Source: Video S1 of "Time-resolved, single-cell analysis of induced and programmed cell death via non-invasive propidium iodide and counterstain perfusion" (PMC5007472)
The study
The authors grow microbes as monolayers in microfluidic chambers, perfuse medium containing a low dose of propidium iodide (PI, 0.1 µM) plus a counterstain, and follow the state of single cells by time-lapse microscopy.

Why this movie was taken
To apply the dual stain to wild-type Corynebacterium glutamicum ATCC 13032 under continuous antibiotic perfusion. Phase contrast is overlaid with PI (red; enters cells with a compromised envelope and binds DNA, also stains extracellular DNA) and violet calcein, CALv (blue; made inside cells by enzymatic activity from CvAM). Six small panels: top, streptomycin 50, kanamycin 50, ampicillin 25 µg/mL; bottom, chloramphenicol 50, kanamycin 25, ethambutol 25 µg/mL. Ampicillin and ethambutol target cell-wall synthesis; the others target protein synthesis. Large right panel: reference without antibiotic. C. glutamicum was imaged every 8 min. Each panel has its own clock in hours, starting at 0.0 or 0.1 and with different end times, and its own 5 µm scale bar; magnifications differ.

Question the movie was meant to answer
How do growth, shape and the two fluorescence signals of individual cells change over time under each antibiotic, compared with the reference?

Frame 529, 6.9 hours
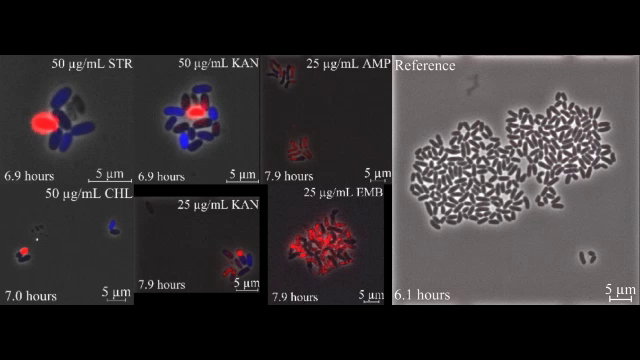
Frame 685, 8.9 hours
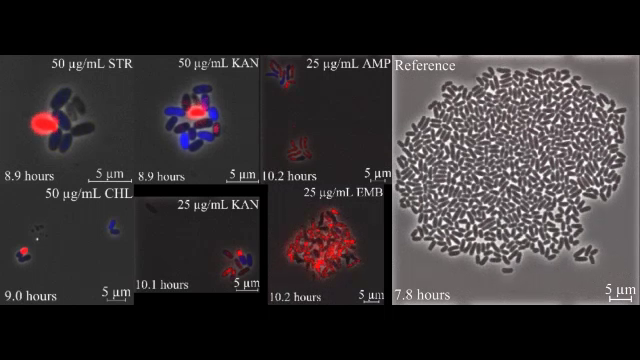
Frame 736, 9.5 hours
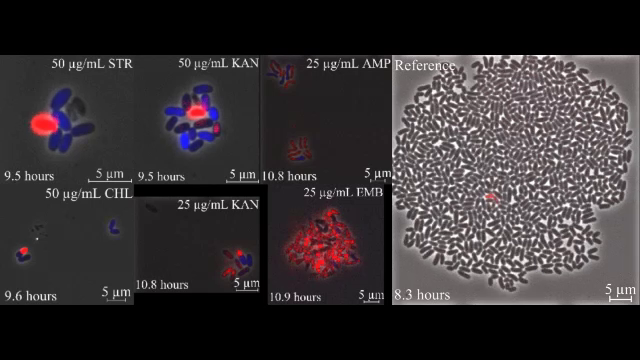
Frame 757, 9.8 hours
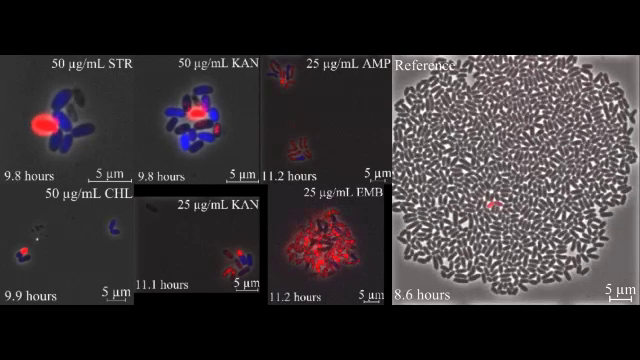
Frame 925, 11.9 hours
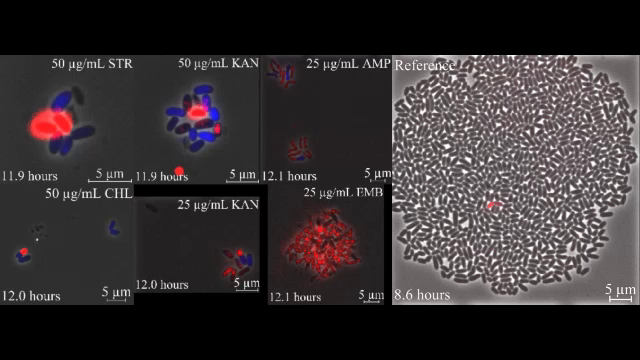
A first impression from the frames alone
Calcein can be high or rising shortly before membrane failure, so it may not report health. Seen: the central streptomycin rod is only weakly CALv-positive until about 7.2 h. It then rises to one of the brightest in its colony by 9.5-9.8 h and becomes intensely PI-positive by about 10.1 h. The brightest lower-edge rod in 50 µg/mL kanamycin ruptures at about 11 h. An ampicillin rod that had regained CALv becomes PI-positive at about 11.0 h on its own clock. Known: calcein level depends on CvAM entry, esterase activity and export, and this species can secrete it. Inference: failing energy-dependent export, or an envelope that lets in more CvAM, could brighten a cell before its membrane opens. Several bright sisters survive, so any link is probabilistic.

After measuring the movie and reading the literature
Brightly calcein-stained bacteria can still die abruptly
Under streptomycin or kanamycin, 2 of 9 scored dying bacteria were the brightest living cell in their colony for the 'metabolically active' dye just before the death dye entered, no more than chance would give, so brightness did not guarantee survival but did not predict death either.

The key tests come first. The idea that calcein foretells death needs dying cells to be brighter, or brightening faster, than living sisters. They were not: 2 of 9 scored deaths struck the brightest cell, against 1.04 expected by chance (P = 0.28), and 1 of 9 struck the steepest riser (P = 0.67). Among five deaths after 5 h it was 2 of 5 (P = 0.12) and 1 of 5. The sample is too small to exclude a modest link. The test of cause, an energy or export reporter, cannot be run on this movie.

The events themselves are real. A streptomycin rod was dim until about 6.5 h, brightened for three and a half hours to become the brightest living cell, and at 10.0 h exchanged calcein for propidium iodide in one imaging step. Its far end brightened too, so red bleed-through is not the source, and sisters in the same images did not follow. The brightest kanamycin rod of twelve burst at 11.1 h; its blue is clipped, so the movie cannot show a rise. The ampicillin rod regained calcein but lost about half just before propidium entered. So all three were or had become bright, and one of three was rising to the end in the movie. Chloramphenicol poles did the opposite, fading before propidium appeared, or without clear propidium at all.

The narrow claim that survives is that high calcein does not guarantee survival in streptomycin or kanamycin, shown in two cells. The simplest account is that arrested, intact cells accumulate calcein and some later rupture. Mean calcein rises for hours across 18-22 chambers under these drugs. Failing export or a leaky envelope remains inference; propidium stayed at baseline until the last step.

Most of this is in print. The source plots the same events in Figures 3d and 3e, on a time axis about 0.87 of the movie clock. Its supplement says calcein export needs energy and that energy limitation is assumed to raise the signal, and for yeast that calcein precedes propidium, as Video S4 shows. The group's earlier paper found starvation and ampicillin raise calcein in this species.

What is left is a caution. Figure 2 counts bright non-growing cells at the endpoint, 51% under streptomycin and 78% under 50 µg/mL kanamycin, and the text calls them apparently tolerant. The two cells described here died before that endpoint, so they were not themselves miscounted as tolerant; but hours earlier they would have met that description. It is inference that some cells counted as tolerant would have died later.

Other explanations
1. Failing export or energy specifically accelerates calcein before death (about 0.15). For: 1 streptomycin cell; same order in 1 yeast cell. Against: steepest in only 1 of 9 deaths (P = 0.67); steep kanamycin risers survived (35.7, 24.3, 18.4/h); chloramphenicol poles lose calcein first. Needs an energy reporter or export mutant: cannot be run.
2. Envelope admits more dye-ester before PI (about 0.05). For: in Fig. 3b a deformed ampicillin cell gains very high CALv after an early PI peak. Against: that cell keeps its calcein to the end; R-G stayed at 1-9 in the streptomycin and kanamycin rods until the final step; the ampicillin rod lost calcein first; the supplement links leaky walls to lower calcein.
3. Dead neighbour effect (about 0.05). For: the streptomycin rise follows death of the touching rod at 5.7 h. Against: the kanamycin upper-right rod beside a dead cell also brightens and survives. Too few cells.
4. Red bleed-through, scaling or illumination: rejected for the streptomycin rise; clipping does hide the kanamycin slope.

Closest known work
PMC5007472 (source, opened) is nearest: it plots both bacterial traces, supplies the export explanation, and states calcein-before-PI for yeast. Left over: the unstated remark that 2 bright C. glutamicum cells died, and that brightness rank at death fits chance.
PMC4625966 (same group and species, passages opened): starvation blocks calcein efflux and raises fluorescence; ampicillin raises it at once; sudden loss marks lysis. Differs: no PI, antibiotics for one hour only, no test of later fate by brightness in what I read.
PMC4914659 (M. tuberculosis, calcein violet-AM and Sytox green, passages opened): double-stained, wall-damaged populations under isoniazid; warns that uptake or efflux may explain calcein. Differs: population snapshots.
PMC7406350 and PMC8148219 (abstracts only): voltage or calcium disturbance linked to aminoglycoside response in bacteria; different reporters, leads only.

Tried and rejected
Brightness or slope as predictors of death: not supported. Red halo as source of blue: rejected. Chamber-wide flicker as cause: rejected, shared by sisters. First chloramphenicol windows missed the cells; corrected. A single PI threshold in kanamycin caught a red flash frame near 3.4 h, so death times were read from traces. Windows were fixed, not tracked; values before about 3 h are less reliable. Ampicillin ranks, kanamycin 25 and ethambutol were not quantified. Not possible here: export or energy test, raw unclipped data, replicate chambers.

